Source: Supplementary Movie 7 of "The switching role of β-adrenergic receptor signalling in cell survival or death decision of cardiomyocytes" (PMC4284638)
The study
The authors combine a mathematical model with experiments on cultured cardiomyocytes from adult male Sprague-Dawley rats, and ask how the dose of isoproterenol (ISO, a β1/β2-adrenergic agonist) affects cell fate.

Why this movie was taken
It is one condition of a live-cell death assay, compared with untreated cells, ionomycin alone and another ISO dose. Isolated ventricular myocytes on laminin were pre-incubated with ISO for 12 h, then given ionomycin (3.5 µM), used as an inducer of cell death. The label reads "ISO 10 nM + Iono"; the caption's unit is garbled and reads as micromolar, so we follow the label. Single panel, greyscale transmitted-light-type images, no fluorescent marker mentioned. Automated microscope, 37 °C. The authors scored cells by whether they were rod-shaped with intact sarcomeric structure. The printed clock runs 0:00 to 9:00, probably hours:minutes; about 55 distinct frames would fit 10 min intervals, as in the methods, but the caption says 5 min intervals for 5 h. No scale bar.

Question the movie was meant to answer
After ionomycin, do the shape and structure of ISO-pretreated cardiomyocytes change, in how many cells, and when?

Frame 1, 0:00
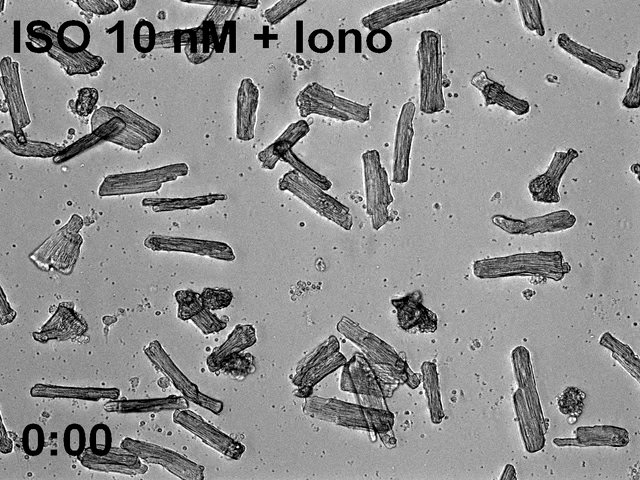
Adult rat ventricular myocytes keep their long rod shape because myofibrils, built of sarcomeres in series, run the length of the cell and are anchored to its membrane. Normally, each beat lets in a little Ca²⁺, which releases more from the sarcoplasmic reticulum. Myosin then pulls on actin, and ATP-driven pumps and Na⁺/Ca²⁺ exchange restore low Ca²⁺ so the cell relaxes. Isoproterenol raises cAMP and PKA activity through β1 and β2 receptors, boosting Ca²⁺ cycling; in other work, β1 signalling can promote death while β2 can also engage Gi–PI3K–Akt survival signalling. Ionomycin carries Ca²⁺ across membranes, and sustained overload can drive hypercontracture, mitochondrial failure and death. The experiment asks whether 12 h of ISO leaves the cells better or worse able to withstand this.

At clock zero most myocytes still hold their architecture: they are elongated, blunt-ended rods with lengthwise myofibrillar texture, though sarcomere banding is hard to resolve at this scale. A minority are already abnormal, including dark, crumpled, blebbed cells, and some with one end bunched up or splayed into a fan. That damage probably dates from isolation, culture or the ISO period, though a very early ionomycin effect cannot be excluded. These cells form the baseline against which new losses must be counted.

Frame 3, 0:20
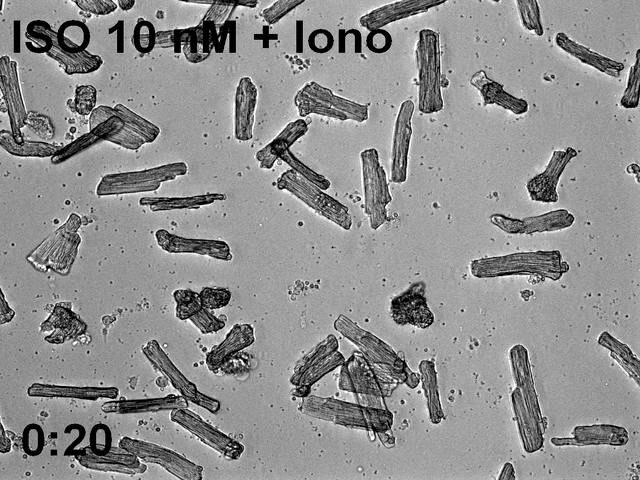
One previously intact myocyte has begun to lose its rod form, while nearly all the others still hold theirs. It was unchanged at 0:10, but by 0:20 it is about 10% shorter, mostly because one end has pulled inward into a thick, dark, bent knob; the rest keeps its lengthwise texture. A twitch caught in one frame would shorten the cell more evenly, so this looks like local hypercontracture. Probably Ca²⁺ has exceeded what pumps and exchange can clear near that end, and the sarcomeres there have over-shortened and stayed locked. Spontaneous death remains possible without the control movies.

Two cells already damaged at the start crumple further into compact, irregular masses, most of it by 0:10, so their collapse was still under way at clock zero. One blebbed, rounded cell has gone from its place and another has appeared elsewhere, probably loose cells drifting rather than new deaths. The uneven response suggests that myocytes differ in their Ca²⁺-handling reserve.

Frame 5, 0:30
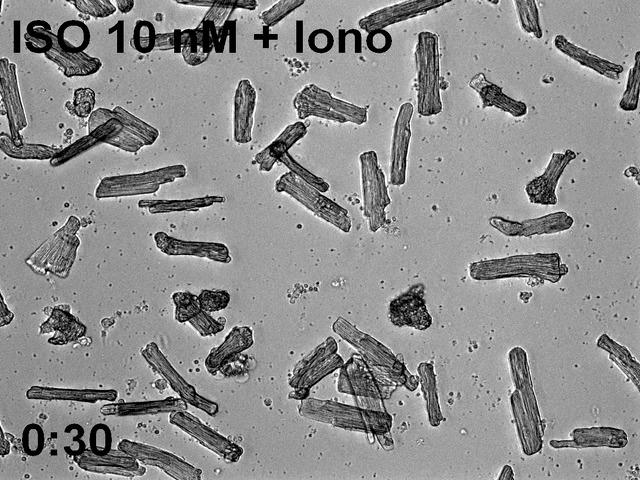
Almost no myocyte changes over these ten minutes. The rods keep their length and lengthwise myofibrillar texture, and I see no new collapse, so most cells are probably still clearing or tolerating the Ca²⁺ that ionomycin lets in. Whether ISO pretreatment contributes to that can't be judged without the other conditions.

The myocyte that bunched up at one end by 0:20 neither relaxes nor shortens further. A shape that persists this long supports hypercontracture over a passing twitch: its sarcomeres there have probably locked or been disrupted. The damage also has not spread along the rest of the cell, so the Ca²⁺ rise may have stayed local or been brought back under control, though Ca²⁺ itself is not imaged.

One small, already collapsed cell loses its blocky outline and becomes a little rounder, continuing old damage rather than adding a new loss. A loose, blebbed cell beside the rods has disappeared, most simply by drifting away.

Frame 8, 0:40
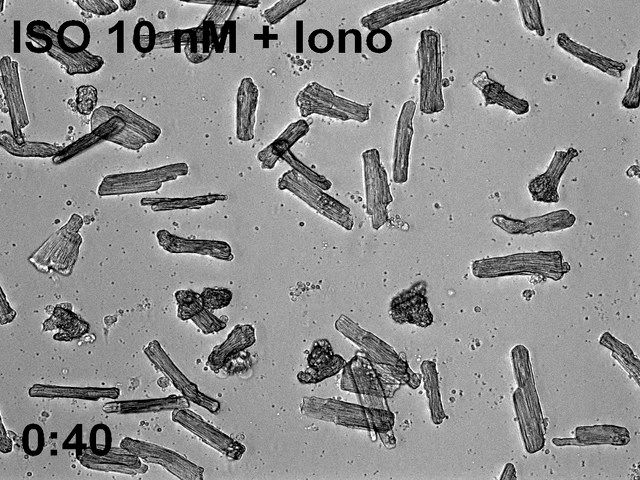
Two myocytes lying side by side in the central cluster have gone into full hypercontracture, the most severe loss so far. They were rods with lengthwise texture at 0:30, though one already had a dark knob at its end. By 0:40 one is a dark, rounded, blebbed mass and the other a short, twisted strip. They could instead be two halves of one split cell, so count one or two losses.

Ca²⁺ overload probably drove myosin to pull the sarcomeres past their working range, tearing myofibrils from their anchorage and letting the membrane bulge into blebs. Such crumpling suggests myosin still had ATP; in other work, pure ATP-depletion rigor tends to leave shorter, squared-off cells. Death is likely, but membrane leakage is not measured.

The touching neighbours keep their length and texture, so the collapse has not visibly spread through contact. Nearly all other rods are unchanged, suggesting that cells fail abruptly at individual thresholds.

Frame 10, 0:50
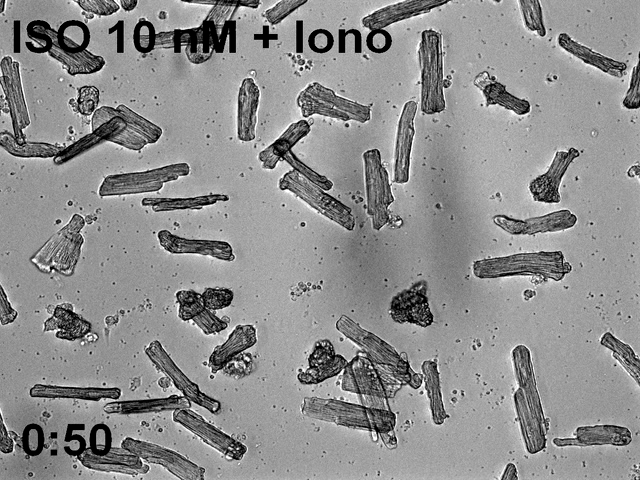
No myocyte visibly loses its rod form in this interval, so the double collapse by 0:40 has not set off a wave of losses. The surviving rods keep their length, blunt ends and lengthwise texture. They are probably still holding Ca²⁺ below the level that locks their sarcomeres, although a slow rise that has not yet changed cell shape would look the same.

The two collapsed bodies in the central cluster neither re-extend nor visibly shrink or bleb further. Their contraction therefore finished within about ten minutes, and its persistence fits disrupted myofibrils with nothing left to restore cell length. The rods touching them remain intact for a further ten minutes, which strengthens the case against rapid spread by contact. The cell bunched at one end since 0:20 is also unchanged.

The smoky shading across the centre is out-of-focus shadow, not a change in the cells.

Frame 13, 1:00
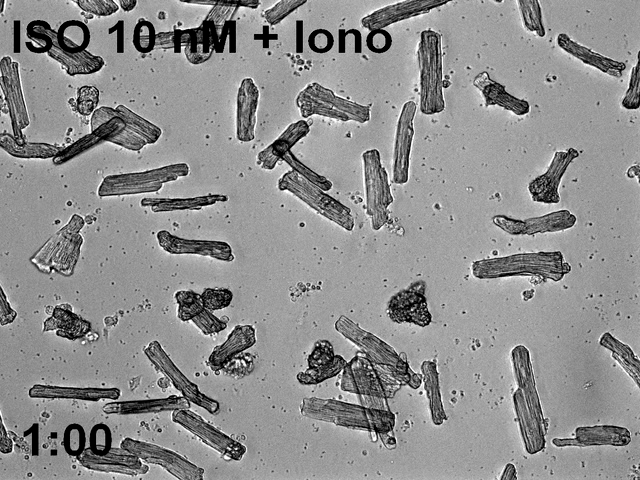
The myocytes hold steady again: no rod visibly bunches or collapses over these ten minutes. After the first hour, the losses I have counted stand at one cell contracted at one end and one or two fully collapsed, out of several dozen. Most cells are therefore still keeping Ca²⁺ below the level that locks their sarcomeres, or have not yet accumulated enough to show it. Intact shape does not prove that their mitochondria are unharmed.

The one change beside an intact cell is at the ragged end of a central rod, where a compact cluster of vesicles swings outward into a loose strand. The vesicles are most simply tethered membrane remnants moving in the medium rather than a bleb bursting. The rod itself keeps its length and lengthwise texture, so they need not mark the start of its death.

The two fully collapsed cells remain compact and their neighbours intact, with no sign of recovery or spread. A cell damaged since the start is still folding slowly into a tighter mass.

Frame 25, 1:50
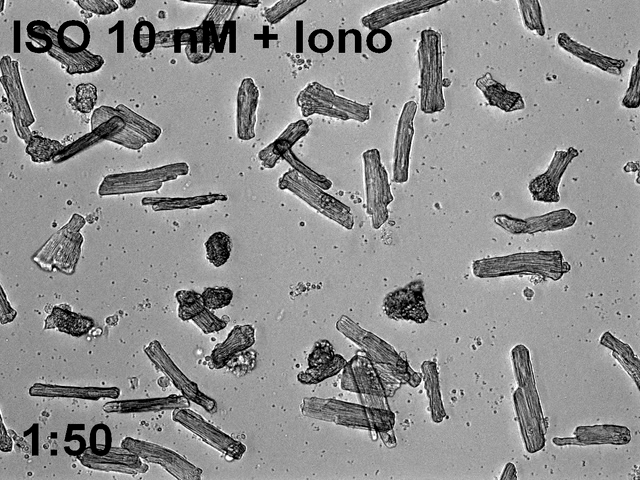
Two more myocytes hypercontract fully, each failing abruptly. The bent cell lying against two rods at the edge of the group is still extended at 1:10, but by 1:20 it has become a granular, blebbed ball. The rods touching it stay long, again arguing against rapid spread by contact.

Between 1:30 and 1:40, the myocyte that bunched by 0:20 shortens to less than half its length and becomes a dark, compact body, rounding slightly more by 1:50. Its local damage was therefore not safely contained. Its remaining sarcomeres probably held until Ca²⁺ clearance failed, perhaps as mitochondria gave out, although neither is measured.

A cell with an already damaged, splayed end contracts into a stubbier block by 1:30. Most rods keep their form, but a few have begun to shorten without any abrupt event: three lose about 2–4% of their length over this interval, while others do not change. That is too slow for a twitch and probably reflects slight, uneven contracture, or ends slipping on the laminin. The full collapses since clock zero now number three or four, still scattered rather than a wave.

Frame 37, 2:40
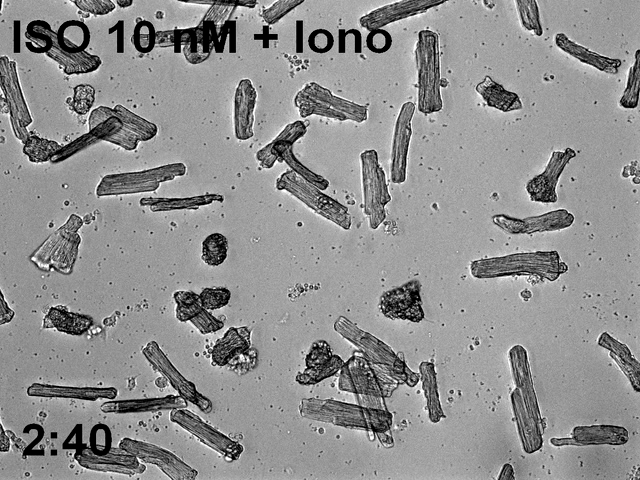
Only one myocyte visibly collapses further over these fifty minutes, and it was already compromised. The short, irregular cell pressed against a clump of granular, blebbed remains keeps its blocky form and lengthwise striping until 2:20. By 2:30 it has pulled into a darker, more compact body with pointed corners, and it stays that way at 2:40. The abrupt, unreversed shortening again suggests hypercontracture. Its remaining myofibrils probably contracted past their working range once Ca²⁺ clearance failed, though a late step in its earlier damage is equally plausible. It was no longer a clean rod, so I would not add it to the losses of intact cells.

A broad myocyte crossed by a dark rod loses a little ground at one end: by 2:00 a strip along one side has pulled back, leaving a stepped, lobed end. The myofibrils in that strip probably shortened or lost their end anchorage while those beside them held.

The other rods keep their form, but many are now shortening by 1–2% over this interval while a few stay constant. The collapsed bodies neither recover nor visibly break up. Failure here thus has two tempos, rare sudden collapse and a slow creep, which would fit a Ca²⁺ or energy state that is marginal in many cells; shape alone cannot show it.

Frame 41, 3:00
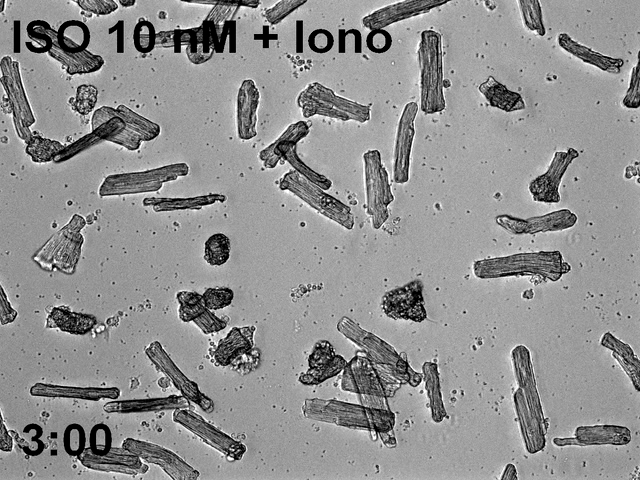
No further myocyte gives way over these twenty minutes. The rods keep their elongated form and lengthwise texture, and any shortening is around 1% or less, so three hours into the recording most of the cells that began as rods still have extended myofibrils. Full collapses since clock zero stay at three or four. The quiet spell weakens the idea of steadily accumulating Ca²⁺ bringing the whole population to failure together. It cannot show whether the survivors are clearing Ca²⁺ well: the slow shortening of several rods since the first hour suggests that some are failing gradually. Nor does it show whether ISO helps them.

The compromised cell that contracted by 2:30 keeps its compact body and its drawn-out corner with a pale bead. It does not re-lengthen, which fits irreversible contracture.

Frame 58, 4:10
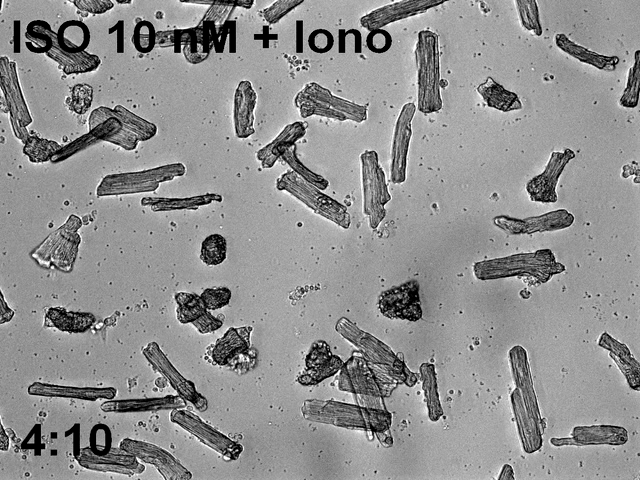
One more myocyte begins to fail, and again at one end first. The thick rod with a small bead on one tip keeps that end broad and squared until 3:50. By 4:00 the end has gathered and folded into an uneven, tapered lobe, and the cell has shortened by roughly 5% in that single step. The rest keeps its lengthwise texture. This is probably local hypercontracture, with Ca²⁺ outrunning clearance where the membrane was already blebbed, although an end peeling from the laminin and folding is possible. The cell bunched at 0:20 later collapsed completely, so this one may follow, but I would not count it as a full loss yet. In the same ten minutes the frayed edge of the fan-shaped cell, damaged since the start, draws in slightly.

The other rods keep their texture past four hours, but several continue to shorten, by 2–4% over this interval, while others hold their length exactly. One of the shortening rods in the lower left group is bunching into a dark knob at its far end. Full collapses stay at three or four. Sudden failure therefore remains sporadic, cell by cell, on top of a slow contracture that affects many cells to different degrees.

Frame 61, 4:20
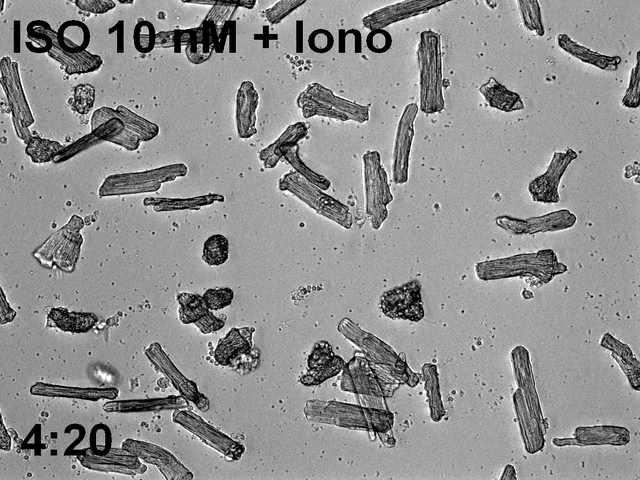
No myocyte visibly changes form over these ten minutes, so the failure that began by 4:10 neither progresses nor reverses. The affected rod keeps its gathered, tapered end, while the rest of the cell holds its length and lengthwise texture. The shadow that lay near it has cleared and the lobe looks the same, so the changed outline was real. Its persistence makes a passing contraction unlikely and fits sarcomeres locked or torn locally, although a folded, detached end would also stay put. The remaining myofibrils are probably still relaxed because Ca²⁺ there is being cleared, but the cell bunched at 0:20 also paused before it apparently collapsed, so this one's fate is open.

The other rods remain extended and the collapsed bodies stay compact, leaving full losses at three or four. Some loose granules beside a central rod have shifted without any change in that cell, so they are most likely drifting remnants.

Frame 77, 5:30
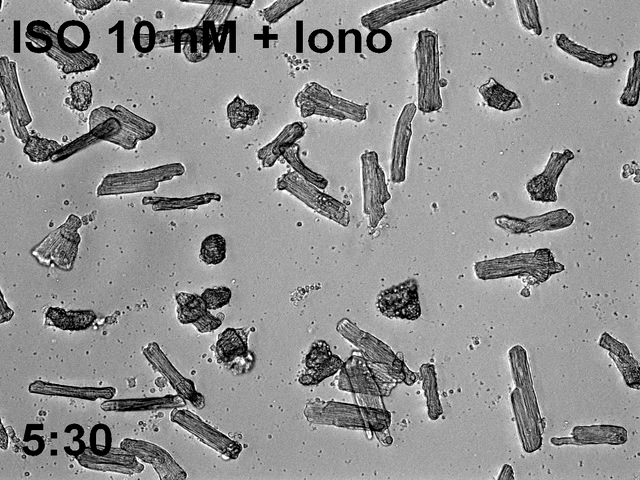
One more myocyte fails completely, and abruptly: the short, isolated rod near the pair of crossing rods keeps its rod form through 5:20, but by 5:30 it is a dark, crumpled body little over half as long and clearly wider. Shortening with widening fits hypercontracture, with myosin probably dragging the sarcomeres together once Ca²⁺ clearance failed. It had already been shortening slowly and its edges were uneven, so it may have had little reserve. Having no touching neighbour, it did not need contact to trigger its collapse. Full collapses now number four or five.

The compromised cell beside the granular remains, apparently the one that contracted by 2:30, still looks blocky at 5:00 but is rounder and darker by 5:10, keeping a thin point at one corner. Its contracture was therefore not finished earlier; remaining myofibrils or attachments probably gave way in a second step.

The other rods keep their rod form, but most shorten by about 1–4% over this interval while a few hold exactly. In the lower rod of the central group, the striated texture draws back from one end and leaves a pale, scalloped cap. Its myofibrils are probably retracting from the membrane there, emptying the end of the cell. Sudden losses remain sporadic while this slow contracture goes on.

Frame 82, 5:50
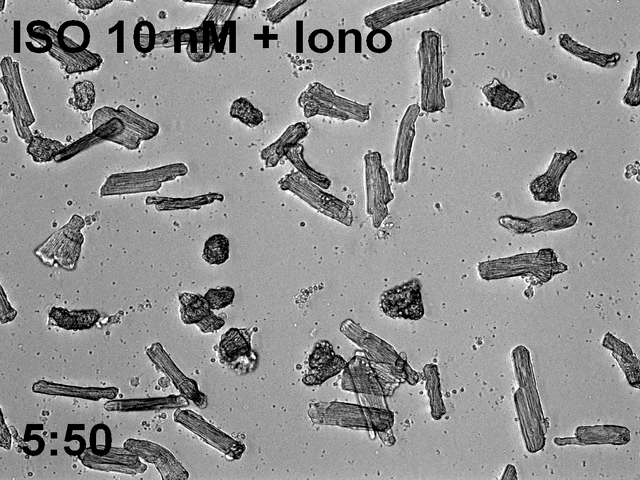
No further rod fails over these twenty minutes, but one contracted myocyte, apparently the isolated cell that collapsed by 5:30, remodels further. Its spiky, star-like outline has become a smoother, compact oval by 5:40, and it keeps that form at 5:50. The points were probably places where the crumpled cell still gripped the laminin or where torn myofibril bundles pushed out the membrane. Once those let go, the body could round up, although a loosened cell tipping over to show another face would look much the same. Either way it does not re-lengthen, which fits irreversible contracture.

The granular vesicles at the ragged tip of a central rod swing from one side to the other while that rod keeps its length and texture. They are probably loosely tethered membrane remnants rather than new blebs.

The other rods stay extended, so full collapses remain at four or five.

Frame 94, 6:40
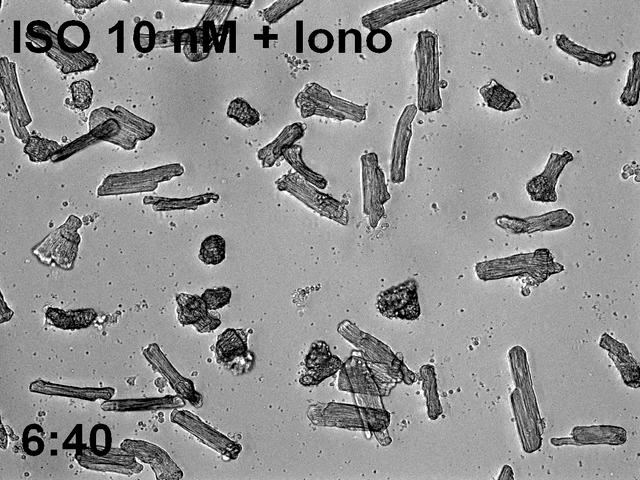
No myocyte collapses or folds abruptly over these fifty minutes, yet the population is not quite still. Most rods keep their lengthwise texture, but several go on shortening, the fastest by 2–4%, among them the thin rod of the left group, the curved rod near the top edge and the lower rod of the central group. Others do not shorten at all. A relaxed sarcomere needs both low Ca²⁺ and ATP to keep myosin detached; in other work, uncoupling mitochondria to drain ATP makes adult rat myocytes shorten irreversibly (PMC12872633). The rods of constant length are therefore probably meeting both needs. The creeping ones may have raised resting Ca²⁺, failing ATP supply, or loosening attachments, none of which is measured here.

In the lower central rod the pale cap left behind by its receding striations is now a distinct, granular end.

The compact myocytes, including the one that rounded up by 5:40, neither re-extend nor break apart, as expected of irreversible contracture. The vesicles at the ragged tip of the central rod keep swinging around it, supporting tethered remnants rather than active blebbing. Full collapses remain at four or five.

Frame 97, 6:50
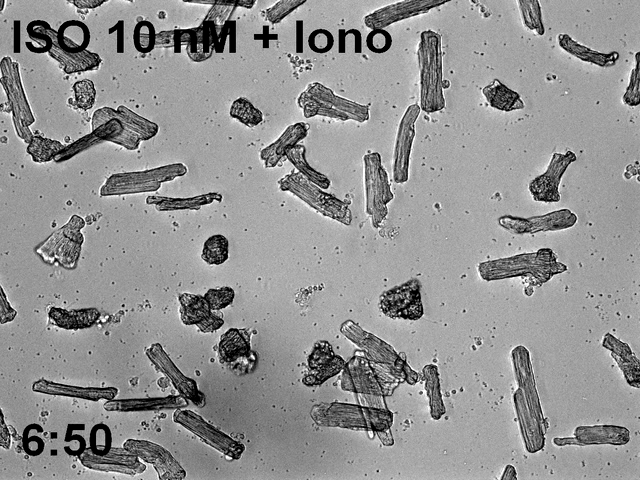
No myocyte gives way in another ten minutes. No rod bunches or newly blebs, and the slow shortening of some cells amounts to less than 1%, too little to see over this interval. The survivors keep their lengthwise texture, so most of their myofibrils are still extended and anchored. The whole field shifts slightly together, which is stage drift rather than cell movement, and the dark haze among the lower rods is out-of-focus shadow that leaves their outlines unchanged.

The contracted cells keep their compact shapes, including the granular, blebbed one beside the central group. No new blebs appear on them, so their collapse seems mechanically finished, though whether their membranes still hold is not measured. The rod whose end gathered by 4:10 gives no sign of full collapse, so local damage does not always spread quickly through a cell.

Full collapses stay at four or five. Failures have been rare and irregularly spaced, so ten more quiet minutes neither show that the survivors are safe nor that ISO protects them.

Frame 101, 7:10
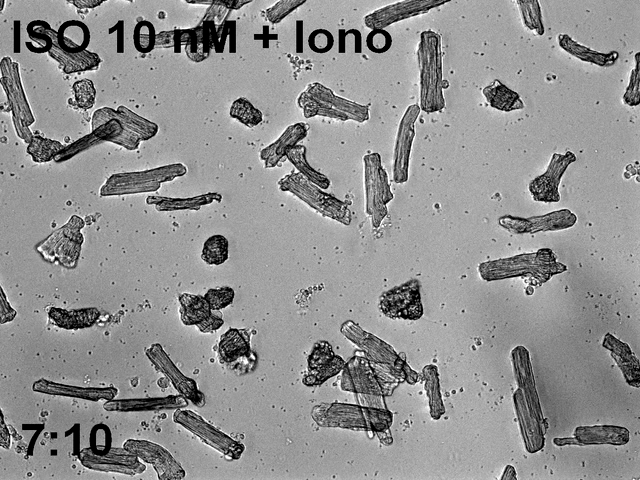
No rod collapses over another twenty minutes, and full collapses remain at four or five. The shadow now lying over the rods on one side of the field is out of focus, and the cells beneath it keep their outlines.

The fan-shaped cell damaged since the start is not inert: between 7:00 and 7:10 its frayed edge draws in by about 3%. With its fibres spread from a narrow neck, even a few remaining attachments letting go, or a little residual contraction, would pull the edge back.

The thick rod with a gathered end shows how slowly local damage can act. At that end the myofibrils bend and fan out beside a cluster of vesicles, while along the rest they stay parallel, and the cell shortens by less than 1%. The disrupted end is not dragging the remainder into sudden contracture, probably because Ca²⁺ entering there is largely cleared before it spreads, though this is not measured. The lower rod of the central group, with its pale cap, shortens faster, by about 2%.

The loose vesicles at the ragged tip of the central rod shift again, as tethered remnants would. The contracted cells neither re-extend nor break up.

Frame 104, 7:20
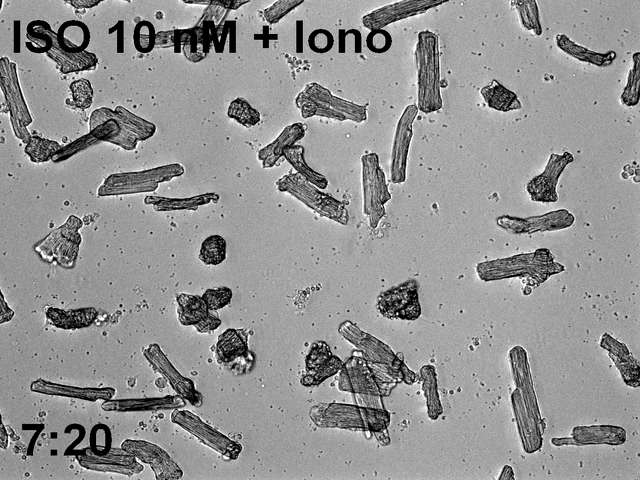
No myocyte gives way over these ten minutes. The rods keep their elongated form and lengthwise texture, with at most slight further shortening of the slowly contracting ones, and full collapses stay at four or five. The out-of-focus shadow has cleared, and the rods that lay under it look the same. In the thick rod with a disrupted end, the myofibrils still fan out beside the vesicles there and run parallel along the rest of the cell, so the damage is not spreading fast enough to see.

No rod has visibly collapsed since about 5:30. Either the most vulnerable cells have already failed, leaving myocytes with more Ca²⁺-clearing reserve, or the ionophore's effect is fading. The slow shortening of some survivors argues against a full recovery. With so few failures, a gap this long could also be chance, and the movie alone cannot say whether ISO contributes.

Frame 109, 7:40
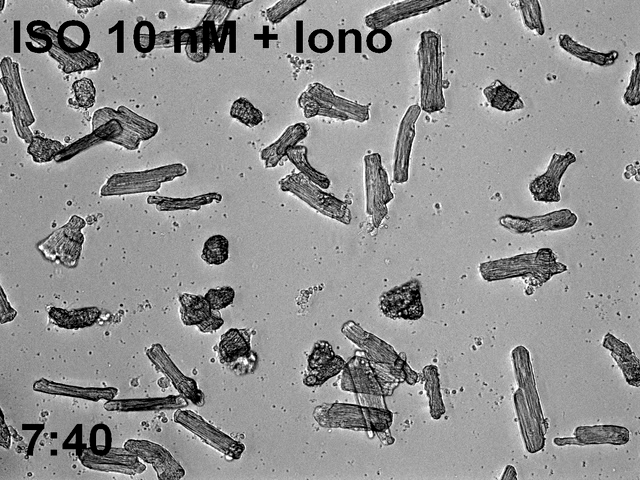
No rod collapses over these twenty minutes; the contracted cells stay compact and full collapses remain at four or five. The slight movement shared by the whole field is stage drift, but it does not explain the small length losses, about 1–2% in the most affected rods, because other rods keep their length exactly.

The group of touching rods near the collapsed cells is informative. One has a dark, contracted knob that has built up at its far end over several hours, and that cell is still losing length slowly, while a rod it touches holds its length. The fan-shaped myocyte damaged since the start keeps its splayed outline instead of balling up, yet its frayed edge draws in once more between 7:30 and 7:40. Damage here therefore settles into slow, stepwise retraction rather than a fixed state, either because the intact part still partly controls its Ca²⁺ or because weakened attachments give way one by one. Shape cannot tell these apart, so a slowly changing cell is not necessarily a living one, and the rods of constant length remain the better measure of survival.

